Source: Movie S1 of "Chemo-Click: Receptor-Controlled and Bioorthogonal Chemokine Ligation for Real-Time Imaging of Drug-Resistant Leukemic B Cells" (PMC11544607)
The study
The authors make BODIPY dyes carrying a tetrazine group, which acts as a quencher and can react with a partner molecule called BCN. They attach such reagents to human chemokines and test them as labels for cells carrying particular chemokine receptors.

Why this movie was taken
It is an early test of the small-molecule pair alone, with no chemokine attached. Live MCF-7 human breast cancer cells were incubated with the dye, compound 4 (10 µM), and BCN, which is cell-permeable, was added (100 µM) without washing. Green is BODIPY fluorescence from compound 4 or its reaction product; red is DRAQ5 (5 µM), a nuclear stain. Single panel, fluorescence microscopy. The printed clock runs from 0 to about 1 min 56 s over 46 frames, so about 2.6 s apart if evenly spaced. Scale bar 10 µm. The exact moment of BCN addition is not marked. The movie number is taken from the file order and caption.

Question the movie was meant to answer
Does the green signal in live cells change over time with dye and BCN present and, if so, how fast and where?

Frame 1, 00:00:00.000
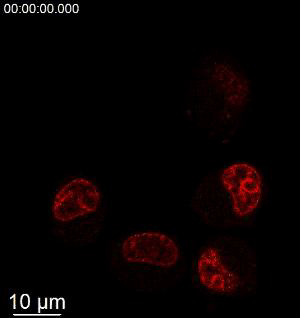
These MCF-7 breast cancer cells are acting as living reaction vessels for two small molecules that should meet inside them. Compound 4 is a BODIPY dye kept dark by its attached tetrazine. From known chemistry, the strained alkyne BCN reacts with tetrazine in an inverse-electron-demand Diels-Alder cycloaddition, which releases nitrogen and leaves a pyridazine that quenches poorly, so BODIPY can fluoresce. BCN must cross the plasma membrane and find dye inside, so the signal's timing will reflect entry as well as reaction, and its location will show where the dye or product collects.

At this moment the cells show essentially no BODIPY emission. That fits quenched dye, but darkness alone cannot show how much compound 4 has already entered, or whether BCN is present yet.

DRAQ5 marks DNA in five nuclei, one of them faint, probably because it lies mostly outside the focal plane. DNA is concentrated along the nuclear edge and in rings around dark, probable nucleoli, the usual arrangement of heterochromatin in interphase. The nuclei sit off-centre, and weak extranuclear DRAQ5 signal hints at rounded cytoplasm beside several of them, the space where any BODIPY signal can now be judged against the nucleus.

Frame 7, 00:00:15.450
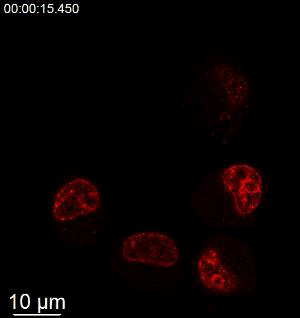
Compound 4 stays quenched in these cells for the first 15 seconds, since no BODIPY emission rises in the cytoplasm, around the nuclei or at the cell edges. This is a useful baseline: whatever dye the cells hold is not being unmasked detectably by intracellular chemistry or by the imaging light on this timescale. The silence does not yet separate three possibilities: BCN has not been added, it is still mixing and crossing the membrane, or it has arrived but made too little product to detect. Tetrazine-BCN reactions are second order, and at 100 µM BCN they can take seconds to minutes depending on the tetrazine, so a short lag would not be surprising.

The nuclei keep their positions and shapes, and DRAQ5 still outlines the same nuclear edges and perinucleolar rings. The cells therefore show no sign of rapid swelling, shrinkage or chromatin rearrangement, and a later BODIPY rise could be compared in the same cells.

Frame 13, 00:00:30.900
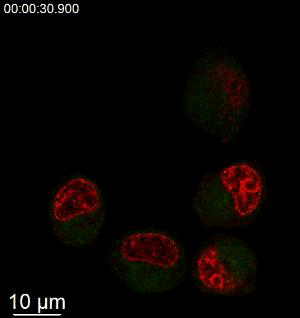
The cells begin to unmask BODIPY: cytoplasmic emission emerges at about 23 s, is clear by 26 s and reaches 12–15% of its eventual level in every cell at 31 s. All five cells brighten together, within a frame of one another, which fits a shared trigger, probably BCN reaching them, crossing the plasma membrane and converting the tetrazine. Because the addition time is unmarked, the earlier dark period cannot be read as a reaction lag.

The rise also accelerates, gaining more in each frame than in the last. A reaction that met its full BCN dose at once would start fastest and then slow, so BCN is probably still mixing in and entering.

The signal spreads through the cytoplasm, weak or absent over the nuclei, with no front moving inward from the cell edge. Small molecules can cross a cell this size in well under one frame, so entry would look uniform. A faint brighter patch beside the indented nucleus is already present by about 28–31 s. Lipophilic BODIPY product probably partitions into cytoplasmic membranes, which would explain both features. The medium shows nothing, but the display cuts its background to black, so weak emission there cannot be excluded.

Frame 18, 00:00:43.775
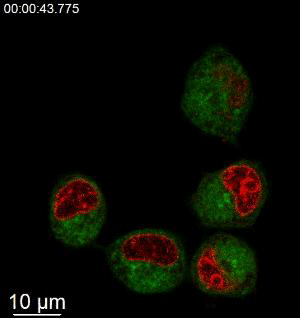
The cells convert quenched compound 4 at their fastest rate about now: BODIPY gain per frame grows until roughly 39–44 s, then holds, and emission is near half its eventual level in all five. Until this point all five cells brighten at almost the same absolute rate, so a shared supply, probably BCN arriving from the medium, seems to set the early pace. With BCN in tenfold nominal excess, a fully mixed reaction would have slowed from the start; acceleration suggests BCN or dye was still entering. Product could also form in the unwashed medium and then partition into cells; the dark medium does not exclude this if product emits poorly in water.

Brighter patches stand out beside the nucleus, clearest from about 36–39 s in the cell with the indented nucleus. That patch keeps about 1.5 times the emission of nearby cytoplasm throughout the climb, so it is probably a pre-existing membrane compartment filling in step with the rest, not a late gathering of product. It may be Golgi or endosomal membrane, though no organelle marker confirms that. BODIPY also now fills the thin cytoplasmic rim around the nuclei. Cell outlines and DRAQ5 patterns stay steady, so labelling has caused no obvious acute damage.

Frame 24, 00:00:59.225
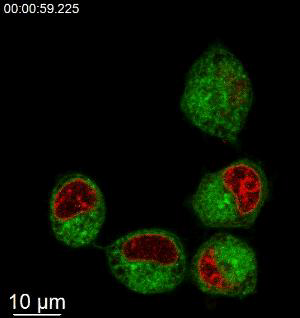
The cells go on building up emissive BODIPY product, but conversion has started to slow: the gain per frame at 59 s is about half its peak or less, and emission stands at roughly 70–90% of its eventual level. Falling gain is what one expects as quenched compound 4 is used up. The cell with the faint nucleus slows early, while the indented-nucleus and lowest rounded cells keep a steeper climb.

The product now maps the cytoplasm as a mottled, mesh-like texture that spares the interiors of the four well-focused nuclei, supporting partitioning into internal membranes, probably including ER. In other cells, colchicine-BODIPY conjugates rapidly associated with membranes, including ER (PMC12261228). The faint nucleus is overlain by bright BODIPY, probably because this section passes mostly through cytoplasm there. The juxtanuclear patches keep their places and brighten along with the surrounding cytoplasm. Small dark compartments at the edge of the cell with the elongated nucleus exclude product. They are probably watery vacuoles, since lipid droplets often take up lipophilic BODIPYs, and they were faintly visible earlier, so contrast revealed them.

A thin process linking this cell to its neighbour also gains signal, perhaps a retraction fibre or membrane tether. DRAQ5 detail softens in some nuclei, more likely from focus drift or bleaching than chromatin change.

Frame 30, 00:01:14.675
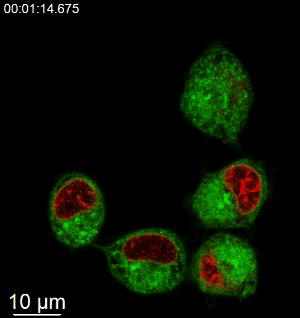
The cells are still accumulating emissive BODIPY product, but more slowly: cytoplasm gains about 10–20% over these 15 seconds, far less than the climb after onset. The slowing is what one expects as quenched compound 4 is used up under excess BCN, though slower dye entry or bleaching offsetting new product could look similar. The cells no longer behave alike. The cell with the faint nucleus has almost stopped brightening by about 70 s, whereas the indented-nucleus and lowest rounded cells gain nearly 20%, perhaps because they hold or take up more dye.

The distribution is largely settled. The well-focused nuclear interiors stay low, and the juxtanuclear patch beside the indented nucleus persists in place, arguing for a stable membrane compartment rather than a passing wave of dye. Thin BODIPY-bearing walls outline the dark compartments at the edge of the cell with the elongated nucleus, supporting membrane-bounded vacuoles, or perhaps surface folds or blebs; they show no sustained enlargement.

From about 62–67 s a BODIPY-bearing protrusion with dark pockets beside it becomes distinct at the margin of the lowest rounded cell, perhaps a bleb or membrane fold. The DRAQ5 profile also shrinks in this cell and fades in the already faint nucleus, probably because the optical section has shifted, so the protrusion may have moved into view.

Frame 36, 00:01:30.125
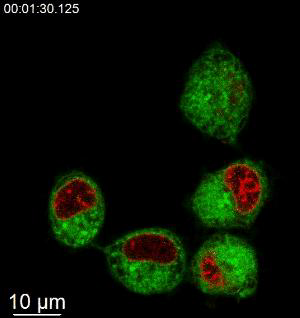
The cells are approaching saturation at different times. BODIPY in the cell with the faint nucleus is level, and the elongated-nucleus cell gains only about 3%, but the other three gain 8–9% over these 15 seconds, a steady rise. Most of the accessible compound 4 has probably reacted; the remaining gain could be late conversion, continued entry, or a section shift bringing more cytoplasm into view.

After its fastest phase at about 44 s, each cell's rise flattens with a time constant of roughly 11–22 s. If reaction set the pace at 100 µM BCN, this would imply about 450–900 M⁻¹ s⁻¹. Other BODIPY-tetrazines reacted with BCN at about 120–130 M⁻¹ s⁻¹ in solution (PMC11077493), and another fluorogenic tetrazine reached 1100 M⁻¹ s⁻¹ (PMC10395273). The value is only a rough guide, because BCN's concentration inside the cells is unknown and may exceed that outside if it collects in membranes.

The patch beside the indented nucleus stays in place but stands out less, from about 1.5 times nearby cytoplasm at 59 s to 1.3 times now, as expected if product is exchanging among membranes, though focus drift could also lower its contrast. The well-focused nuclear interiors remain low, so extra time has brought little product there. The dark compartments beside the elongated nucleus now look less distinct, probably a changing section or membrane motion. The protrusion on the lowest rounded cell persists with a brighter BODIPY body.

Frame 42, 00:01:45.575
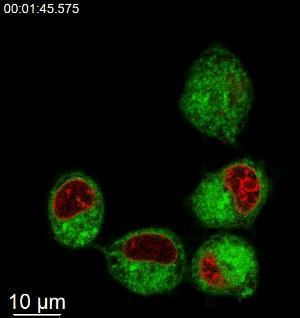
The cells still gain emissive BODIPY, but slowly and unequally: over these 15 seconds three cells rise by about 5–7%, the elongated-nucleus cell by about 2%, and the cell with the faint nucleus is essentially level. Most accessible compound 4 has probably been converted, with a slow remainder from late entry, dye held in less reachable membranes, or a drifting section. Even in the level cell, slow formation balanced by bleaching or efflux would look the same. The absence of a fall argues against rapid net loss. Nothing in this small-molecule pair is designed to anchor the product to a protein, so retention probably reflects membrane partitioning, helped by unwashed reagents outside.

The patch beside the indented nucleus persists. In the cell at the other end of the thin process, the two main bright spots keep their places while another near the cell edge becomes clearer, perhaps through vesicle movement or slight focus change. In the lowest rounded cell, a dark compartment near the protrusion becomes clearer, possibly a vacuole or fold entering the optical section. The well-focused DRAQ5-marked nuclei keep their overall form and still exclude most BODIPY, with no sign of gross acute damage.

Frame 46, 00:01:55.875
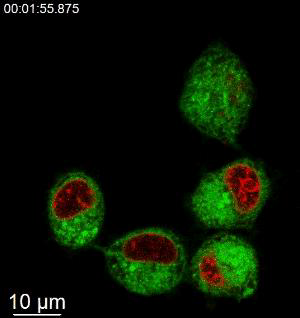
The cells are close to saturation in these last 10 seconds: BODIPY is flat in the cell with the faint nucleus, changes by only about 1–2% in most others, and creeps up by about 3% in the lowest rounded cell. The patch beside the indented nucleus stays put and the well-focused nuclear interiors remain low, so the product has settled into a stable cytoplasmic pattern, probably set by membrane partitioning. At the base of the thin process, the dark compartment becomes less distinct while the process root looks brighter, probably local membrane movement or a small focus change.

Over the whole movie, the cells go from dark to emissive from about 23 s, brighten fastest at about 41 s, reach half their final level at 43–47 s and 90% at 60–82 s, depending on the cell. The accelerating start followed by slowing fits BCN first building up around and inside live cells, then unmasking a limited pool of compound 4. The movie alone cannot separate reaction from entry, or show where product first formed, without a marked addition time and a dye-only control. Steady outlines and DRAQ5 patterns argue against gross acute damage, but do not test longer-term viability.

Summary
Live MCF-7 cells take up small molecules that react to unmask a dye. Compound 4 is a BODIPY quenched by tetrazine; from known chemistry, BCN reacts with the tetrazine, removes the quenching and lets BODIPY emit. The cells stayed dark until about 23 s, when all five began to brighten together. Cytoplasmic emission accelerated at a nearly identical rate in every cell, rose fastest at about 41 s, was already slowing by 59 s and approached saturation at different times: the cell with the faint nucleus levelled by about 70–75 s, while three others still crept up by 5–7% between 90 and 106 s. The accelerating start fits BCN still mixing in and entering, and the slowing fits consumption of accessible dye, although entry, a section shift, or a balance between production and bleaching could also shape it. Product filled a cytoplasmic mesh with brighter patches beside the nucleus, one of them detectable almost from onset, while the four well-focused nuclear interiors stayed low. It probably partitions into internal membranes. Cell outlines and most DRAQ5-marked nuclei kept their form, with no sign of gross acute damage.

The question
The signal clearly changes over time, and the movie answers that part well: the cells are dark at 0 and 15 s, faintly emissive at 31 s, near half their final level at 44 s and at 70–90% of it by 59 s. From first emission, half the gain takes about 20–24 s and 90% about 37–59 s, depending on the cell. It lies in the cytoplasm, including the thin rim around nuclei, with little in well-focused nuclear interiors; the medium looks dark, but its background is cut to black. The cause and reaction rate are answered only partly. The steady dark baseline argues against continuous light-driven unmasking, but BCN addition is unmarked, no dye-only cells are shown, and entry, reaction and product redistribution cannot be separated.

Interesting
1. Product spares nuclear interiors and marks a stable patch beside the indented nucleus, faint by 28–31 s and clear from 36 s. It holds about 1.5 times the nearby emission through the climb, then about 1.3 times late on. Cytoplasmic enrichment is well supported; Golgi or endosomal identity is a guess. Co-imaging Golgi, ER and endosome markers, and adding pre-reacted product, would test whether the pattern reflects affinity or the site of reaction.

2. All five cells brighten at almost the same rate until about 44 s, then diverge in how long they keep rising. A shared early supply of BCN and unequal dye stores would explain this, but so could focus shift late on; confidence is moderate for the first part and low for the second. Marked BCN addition, a BCN dose series and z-stacks would test it. The same stacks, with a membrane dye and vehicle controls, would show whether the dark peripheral compartments and the protrusion on the lowest rounded cell, distinct from about 62–67 s, are vacuoles, folds or blebs.

3. The cells are rounded, although MCF-7 usually spread into epithelial islands, and a thin process runs between two of them. They may be recently plated or weakly attached, and the process could be a retraction fibre or membrane tether. Rounding is clear, its cause is not. Adhesion and actin imaging before and after reagents would test this.

